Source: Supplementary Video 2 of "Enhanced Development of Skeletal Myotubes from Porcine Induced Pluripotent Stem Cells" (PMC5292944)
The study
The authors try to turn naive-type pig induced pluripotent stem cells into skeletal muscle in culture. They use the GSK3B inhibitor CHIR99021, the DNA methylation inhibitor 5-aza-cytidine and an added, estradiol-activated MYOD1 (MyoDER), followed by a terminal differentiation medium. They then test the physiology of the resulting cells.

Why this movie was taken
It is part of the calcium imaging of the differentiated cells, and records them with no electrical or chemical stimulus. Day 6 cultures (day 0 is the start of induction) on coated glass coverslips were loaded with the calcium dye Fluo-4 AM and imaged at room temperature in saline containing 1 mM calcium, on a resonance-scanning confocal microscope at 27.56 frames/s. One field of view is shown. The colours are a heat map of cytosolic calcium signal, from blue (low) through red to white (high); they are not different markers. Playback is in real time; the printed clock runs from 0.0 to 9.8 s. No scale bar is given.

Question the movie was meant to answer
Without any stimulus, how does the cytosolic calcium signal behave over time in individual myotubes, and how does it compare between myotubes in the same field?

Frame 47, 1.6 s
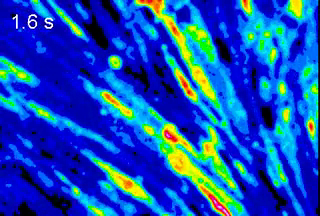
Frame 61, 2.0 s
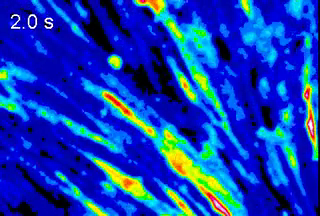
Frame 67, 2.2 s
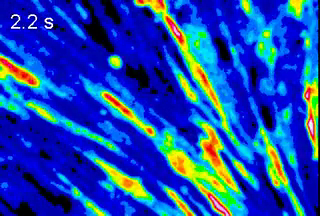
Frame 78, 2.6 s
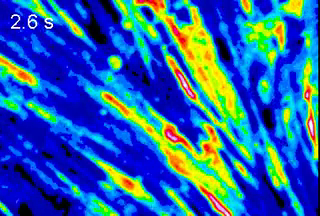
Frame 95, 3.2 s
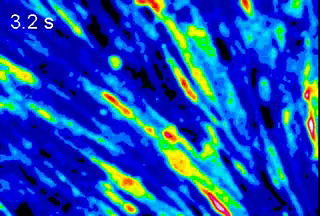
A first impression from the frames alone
Two separated stretches fire as one in all six transients and point at each other along one line. Seen: both rise within a frame or two near 1.0, 2.4, 4.0, 5.4, 6.6 and 8.5 s, and both stay silent afterwards. Their shared interval varies from about 1.2 to 1.9 s. In the close-ups (frames 34, 124, 163, 256) each has a tapering tail aimed at the other, and the line between the tails passes a dim gap beside the rounded cell. Inference: this is most likely one long myotube with a thin or out-of-focus middle, or two cells tightly joined end to end. If two cells, it is the strongest coupling in the field, beside much looser coupling elsewhere. Shared irregularity makes chance unlikely.

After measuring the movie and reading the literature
Two bright stretches are probably one long myotube
In one dish of pig muscle cells, two separated bright stretches flash with calcium together in six of six bursts, and a faint strip between them follows the same rhythm, so they are more likely two visible parts of one long muscle cell than two linked cells, although no label shows the join.

The decisive tests are missing: this field has no membrane or nuclear label, z-stack, dye transfer or voltage record. What follows rests on one pair, six events and a faint signal.

In this field of spontaneously active pig myotubes, many neighbours keep their own calcium rhythm. A slender stretch at upper left and a curved cell beside the central myotube, well apart, do not: they fire together in six of six events, within one frame each, at intervals from 1.2 to 1.9 s, and neither fires alone. Their traces correlate at 0.96; shifting one never gave more than 0.29. Among separated region pairs theirs is the highest correlation, narrowly, and their axes lie within 3 degrees of the line joining them. The observation is confirmed.

The first reader offered one long myotube with a dim middle, or two tightly joined cells. I favour the first, at about 80%. After neighbouring cells are regressed out, a strip following the pair's rhythm crosses the gap in 14 of 14 rows tested. Its strength levels off with distance from the bright ends, whereas pixels off the line at the same distances average near zero, so it does not behave like haze. It steps up in five of six events, and the rounded cell beside it does not follow the train.

Several results speak against certainty. The strip has about a tenth of the end signal. Without regression it rose in only three of six events, and a parallel line looked similar. Its path was drawn from the correlation map. In the caffeine movie, seven of eight strongly correlated separated pairs are collinear, against 9% of all pairs, but no continuous strip was found in five of five tried. The acetylcholine and field-stimulation movies showed no such collinear pairs. Chance on timing alone would give about 0.2 such pairs in the field.

The curved cell is earlier in six of six events by about 21 ms, below the frame period. Scan order or the slower upper-left rise could cause this, as could a real delay; direction is not readable. Electrical spread is an inference. In mouse C2C12 myotubes, local stimulation raises calcium throughout a cell within 25 ms and spares neighbours. Rat cultures are thought to contain electrically joined, partly fused myotubes, so two coupled cells remain possible.

The source paper reports asynchronous cells and plots four, none of them this pair; its day 6 images show long parallel myotubes. The finding is real, unreported there and ordinary: a caution that separate bright stretches need not be separate cells.

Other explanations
1. Two cells coupled end to end (gap junction or unfinished fusion); about 17%. For: PMC5095645 infers electrically interconnected rat myotubes, possibly by unfinished fusion; a coupled partner that follows 6 of 6 events looks the same in calcium, and two cells could both extend into the gap and give the strip. Against: 0 of 6 failures, no solo event, no boundary visible in the strip (though one would be hard to see at this signal).
2. Chance; about 1-2%. With first events aligned, a gamma-renewal simulation matches all six within 2 frames at 9e-5; over roughly 2,200 region pairs that is about 0.2 expected, so timing alone is not decisive. Alignment and the strip argue against it.
3. Shared drive, motion or display artefact; under 1%. Other cells in the same frames follow different trains; repeated frames removed.
4. Strip is haze from the ends: tested and disfavoured, because amplitude levels off with distance and is near zero off-axis. Beyond CU's lower end r is about 0, but it rises to 0.55 at (240,196), unresolved. If haze did explain the strip, one cell versus two would be open on timing and alignment alone.

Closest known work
Nearest: PMC5593883 (opened). Local light stimulation of a C2C12 myotube raises calcium throughout that cell in under 25 ms (n = 12) and not in adjacent cells. Same: whole-cell sub-frame rise, neighbours independent. Differs: evoked, mouse line, whole cell visible.
PMC5095645 (opened): spontaneous potentials in rat myotubes; near-synchronous electrodes (about 100 us jitter) attributed to one myotube, others to electrically coupled, partly fused myotubes. Same two explanations. Differs: electrical, no calcium.
PMC6190753 (opened): culture-wide synchronised spikes travelling at about 0.2-1.1 m/s. Differs: whole culture, later stage.
PMC12121936 (search result only): groups separate regions of one neuron; same analysis problem.
Source PMC5292944: asynchronous cells only.
Left as new: only this one spontaneous pig iPSC example seen as two disjoint stretches.

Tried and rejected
Direction of propagation from CU's 21 ms lead: not readable, below one frame; raster-slope test mixed across other cells. First hand ROI for the curved cell fell on the neighbouring central myotube (r = 0.06) and was corrected. Raw onset steps in the gap: inconclusive, 3 of 6. Haze as sole source of the strip: disfavoured by the distance test. Continuous strip in caffeine pairs: not found, 0 of 5, using straight lines only. Rounded cell as relay: r = 0.10.

